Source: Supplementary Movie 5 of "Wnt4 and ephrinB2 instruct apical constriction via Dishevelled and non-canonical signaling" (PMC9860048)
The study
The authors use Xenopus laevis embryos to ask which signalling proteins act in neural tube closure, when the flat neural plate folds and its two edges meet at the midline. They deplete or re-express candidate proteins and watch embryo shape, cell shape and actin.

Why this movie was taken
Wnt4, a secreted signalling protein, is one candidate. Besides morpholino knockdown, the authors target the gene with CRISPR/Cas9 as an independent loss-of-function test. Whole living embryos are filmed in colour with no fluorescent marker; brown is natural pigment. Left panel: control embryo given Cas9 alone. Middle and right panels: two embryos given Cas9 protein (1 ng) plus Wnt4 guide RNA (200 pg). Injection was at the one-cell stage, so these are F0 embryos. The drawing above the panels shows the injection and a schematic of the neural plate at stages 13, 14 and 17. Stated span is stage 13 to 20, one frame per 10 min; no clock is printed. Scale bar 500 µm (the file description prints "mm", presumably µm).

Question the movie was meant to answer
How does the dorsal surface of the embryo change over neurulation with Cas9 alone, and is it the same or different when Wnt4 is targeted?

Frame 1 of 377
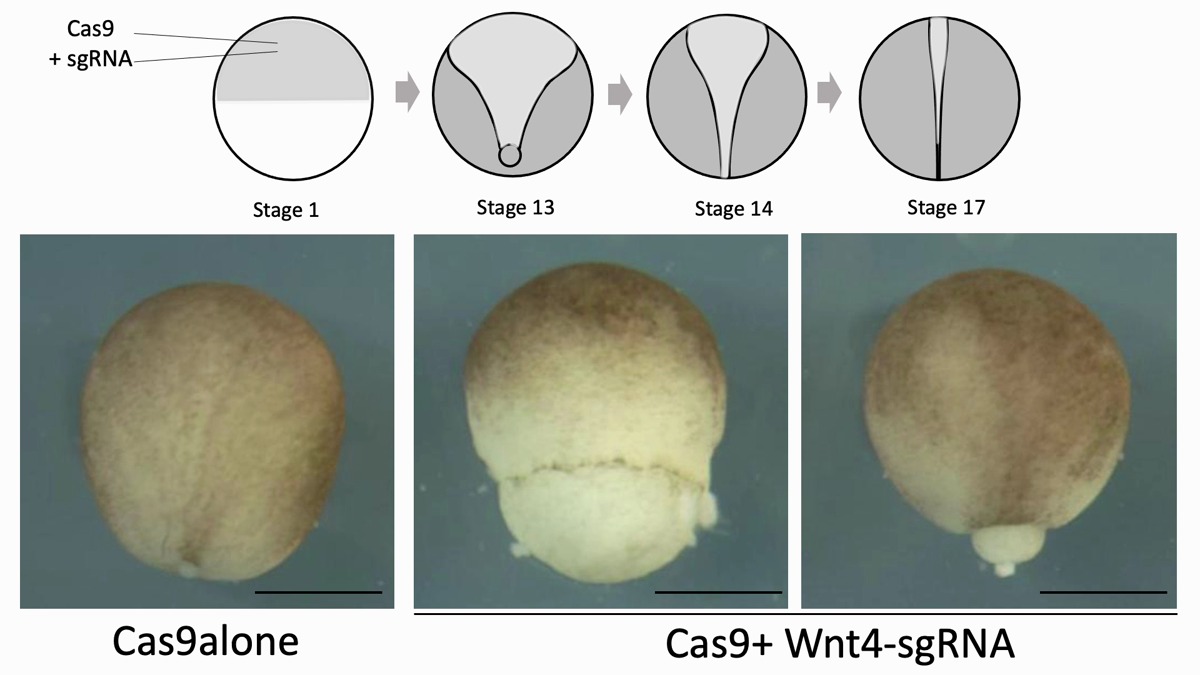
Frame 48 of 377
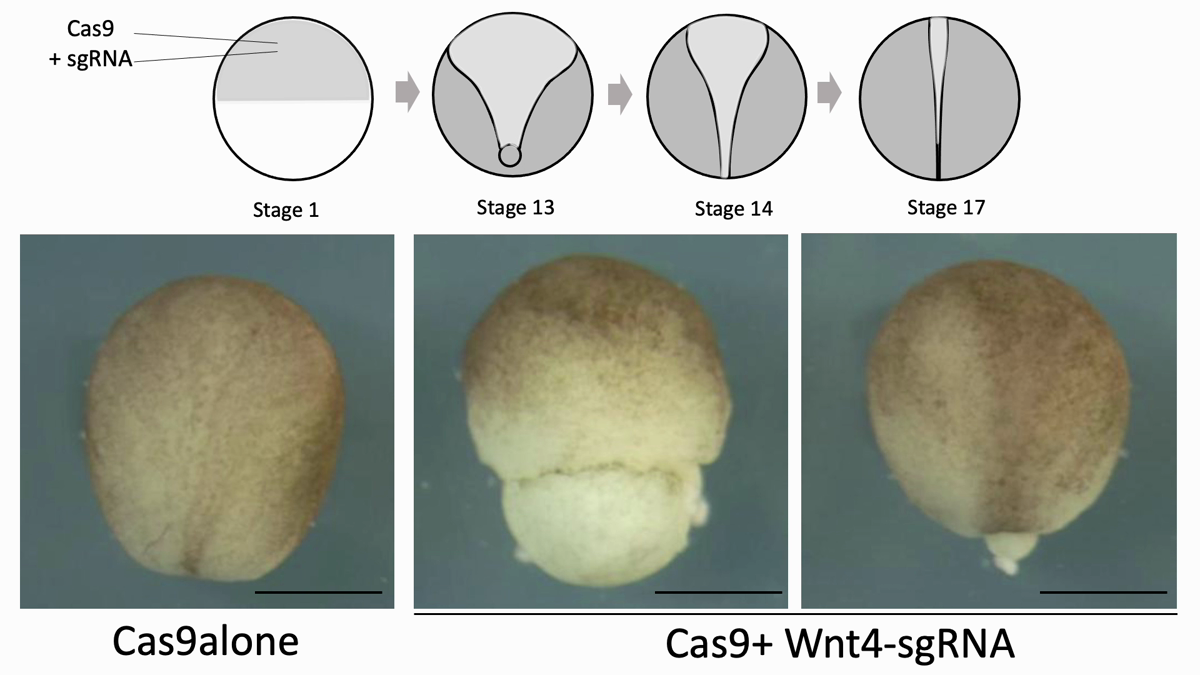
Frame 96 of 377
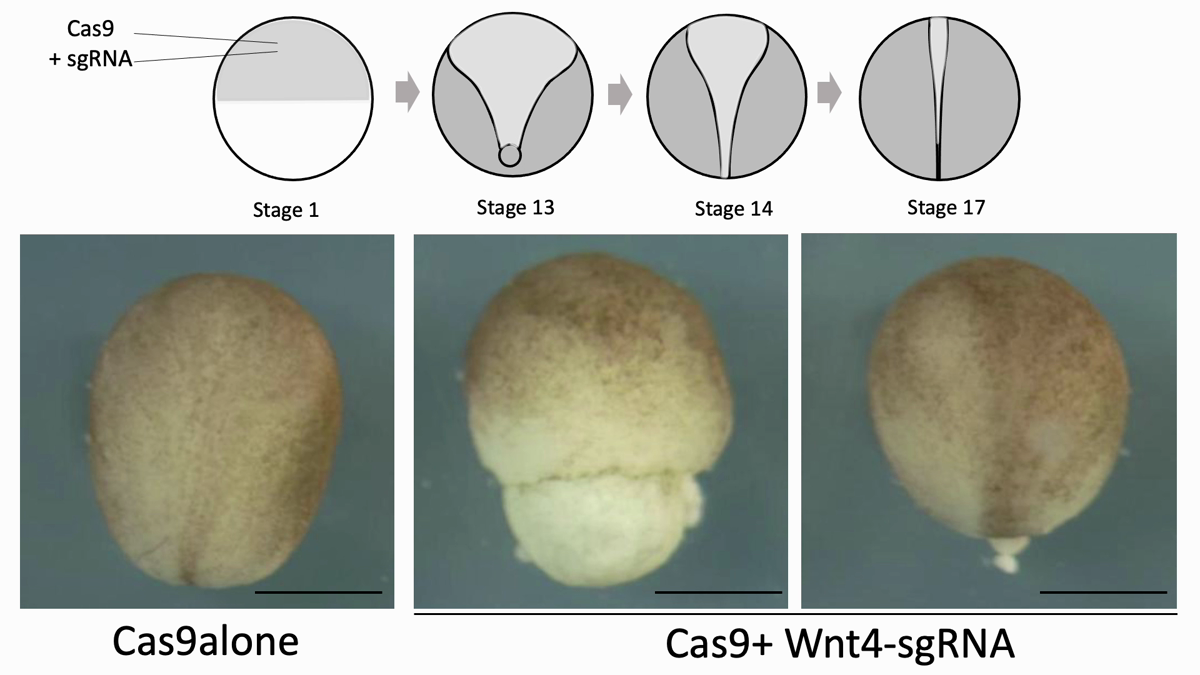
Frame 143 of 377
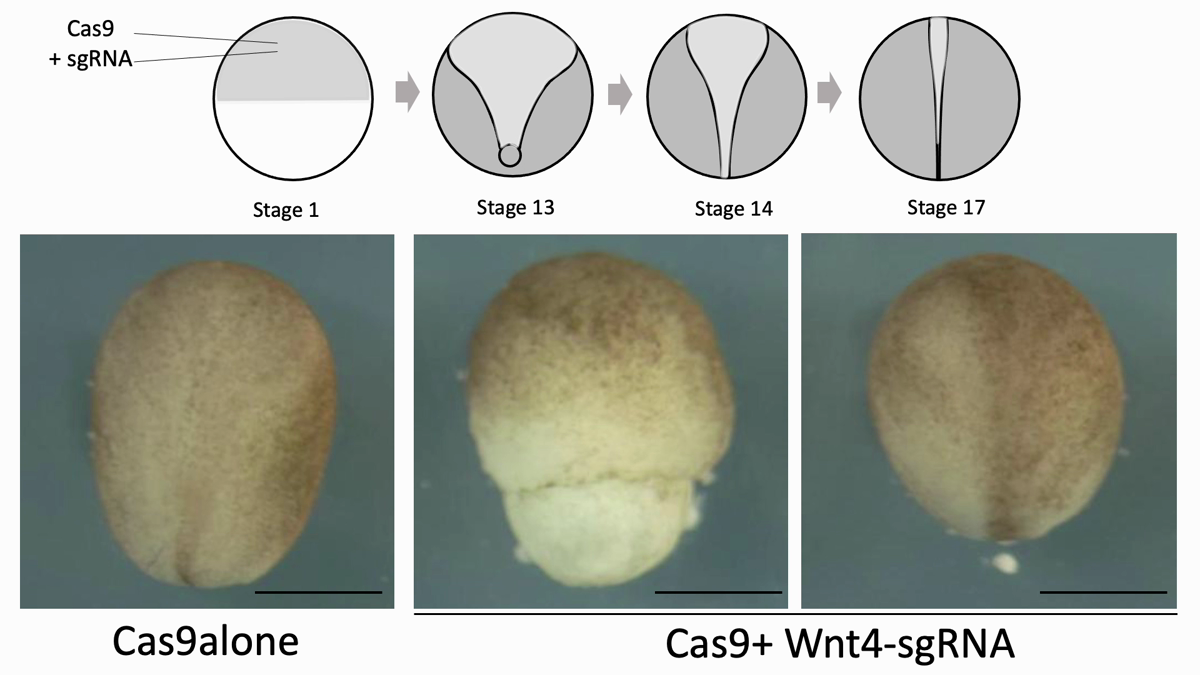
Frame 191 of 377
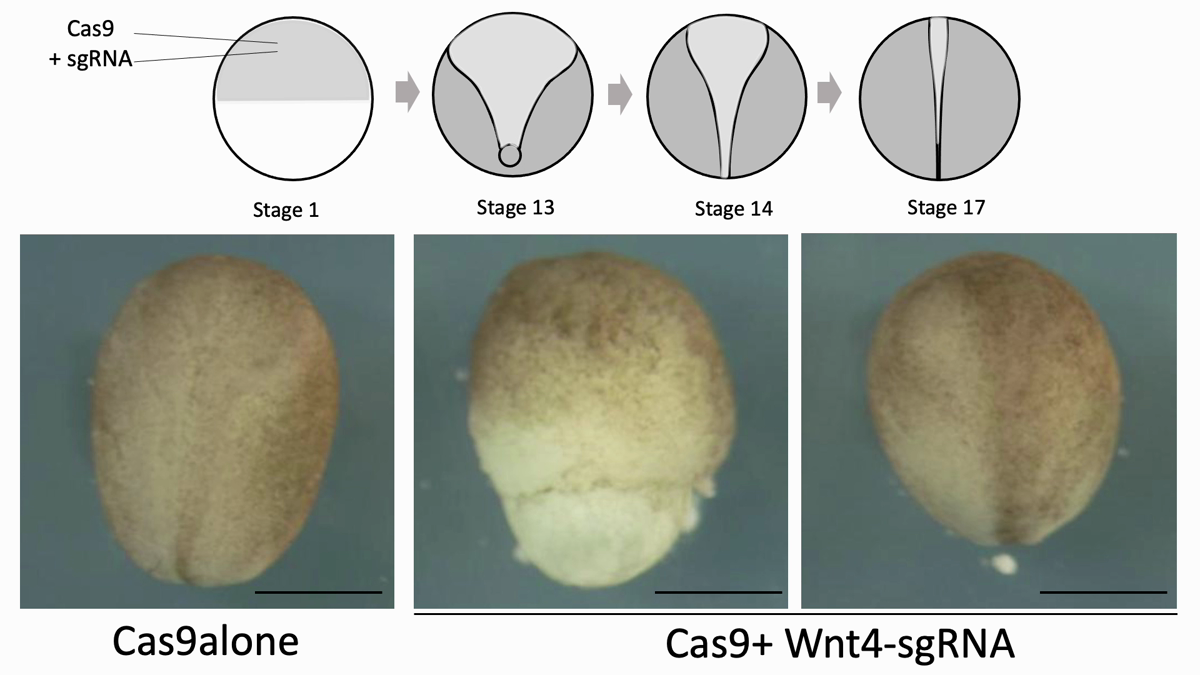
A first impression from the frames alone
Gastrulation is already abnormal before neurulation begins: late blastopore closure in one targeted embryo, failure in the other. Seen: at the first frame the control blastopore is a small pigmented pit, while one targeted embryo has a small yolk plug and the other a broad exposed yolk mass. The small plug is covered by about frame 143; the large one never is. Known: non-canonical Wnt signalling supports gastrulation movements, and an open blastopore can hold neural folds apart mechanically. Inference: Wnt4 may act before the plate folds, or whole-embryo injection was toxic or off-target. Either way, the later fold defect is not a clean readout of neural tube closure.

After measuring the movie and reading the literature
Wnt4-edited frog embryos had already failed gastrulation
Both filmed frog embryos (2 of 2) edited for Wnt4 enter the neural-folding movie with yolk still outside the body, so an earlier gastrulation problem precedes their poor folding; the paper already plots the severe form as exogastrulation.

Frog embryos must take in their yolk and close the blastopore before the neural plate folds. Here the single Cas9-alone embryo has done so at the first frame: a pigmented pit remains, with one tiny pale bead that soon goes. Neither of the two Wnt4-guide embryos has. The right one has a yolk plug about 0.3 mm wide; its rim slides smoothly over it until a sliver is left at frame 143 and none at 156, while a small clump from the tip stays behind. The middle one exposes yolk about 0.8 mm across, never closes, and later shrinks and sheds cells. The observation is confirmed, 2 of 2 against 0 of 1. Each image is repeated about four times, so covering takes about 34 distinct images, nominally 5.5 h.

The decisive tests of cause are missing: no second Wnt4 guide, crispant rescue or quantified editing per embryo was found, and none can be run here. The best reading is still that Wnt4 loss disturbs gastrulation. The paper's Supplementary Fig. 2f scores about five of nine Wnt4-guide embryos as exogastrulated and about four as neural tube defects with a short axis, against 20 of 20 normal controls. Its morpholino series gives gastrulation defects at high dose and neural defects alone at 1.5 ng. ephrinB2 and Ror2 guides gave no exogastrulation category, and their filmed embryos have no comparable plug, although these are not same-batch controls.

One measurement cuts against a simple block. After closing, the right embryo elongates, length/width 1.12 to 1.25 over frames 143-338, more than the control gained then (1.32 to 1.38), but more slowly than the control did from the same starting shape. General slowing is therefore a live rival for that embryo. No clear folds are visible by the end. That an open blastopore mechanically holds the folds apart is untested.

The movie is thus not a clean readout of neural tube closure. This does not undermine the paper's main case: the authors targeted D1.1 and titrated the morpholino to avoid gastrulation defects, and the one Wnt4 morphant in Movie 1 has a closed blastopore.

The severe phenotype is plotted in the source supplement and cited there from earlier work. Paired blastopore and neural tube delays are known for Pkdcc1/2. What is left is one mild embryo that closed its blastopore late, which the still does not show. It is a reader's caution, not a new biological result.

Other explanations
1. Off-target cutting, toxicity or poor egg batch. For: one guide, n=9, no crispant rescue; exogastrulation is often non-specific (established knowledge). Against: morpholino gives the same phenotype in dose order; two other guides do not; Cas9 alone 20/20 normal. Batch is not matched: Movie 2 embryos look different in pigment and lighting, so they are not a same-batch control. About 0.18.
2. General slowing in #2. For: its plug closes, and from frame 143 to 338 its length/width rises 1.12 to 1.25. Against: slower than the control from the same starting value, no clear folds by frame 373, and it cannot account for #1. About 0.12 as the main cause; slowing could itself follow from Wnt4 loss.
3. Separate later role of Wnt4 in the neural plate. Compatible with the best explanation, not exclusive: 1.5 ng morpholino in D1.1 gives neural defects without gastrulation defects, and the one Wnt4 morphant filmed has a closed blastopore.
4. Imaging artefact. Repeated frames are real but harmless; the plug is in focus and shrinks smoothly. Excluded for the observation.

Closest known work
Nearest, opened: PMC9860048 (source paper): plots exogastrulation after Wnt4 editing and cites an earlier Wnt4 morpholino study (reference 39, not opened) for dose-dependent gastrulation defects and open neural tube. Left as new: only the late blastopore closure of one mild embryo (#2).
PMC4536202 (passages opened): Pkdcc1/2 morphants, Wnt/PCP regulators: blastopore closure impaired in over 90% (3.5% in controls) and neural tube closure delayed, with rescue. Same pairing, different genes.
PMC12715262 (passages opened): Sox8 RNA knockdown delays blastopore closure and shortens the axis, with rescue. Different gene.
PMC9868421 (passages opened; abstract): somitic mesoderm shaping needed for neural tube closure; a possible link, not Wnt4.
PMC10912572 (passages opened): Wnt4 in frog anterior neural development; no gastrulation result in passages seen.
PMC5688082 (TRPM6) and PMC5917322 (syndecan-4): listing or abstract only; loss or involvement in both gastrulation and neural tube closure.

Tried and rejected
Plug breaking off instead of being covered: rejected, only the tip clump detaches. Repeated frames as cause: rejected. Small extruded cells as a specific sign: rejected, they also occur in control embryos and other conditions. My own earlier wording that #2 'elongates little after closure': withdrawn, because it gains more than the control over frames 143-338. First mask used a loose threshold and failed on some control frames, so its areas are not used. One plug-segmentation run returned no output and was replaced by width rows and moments.

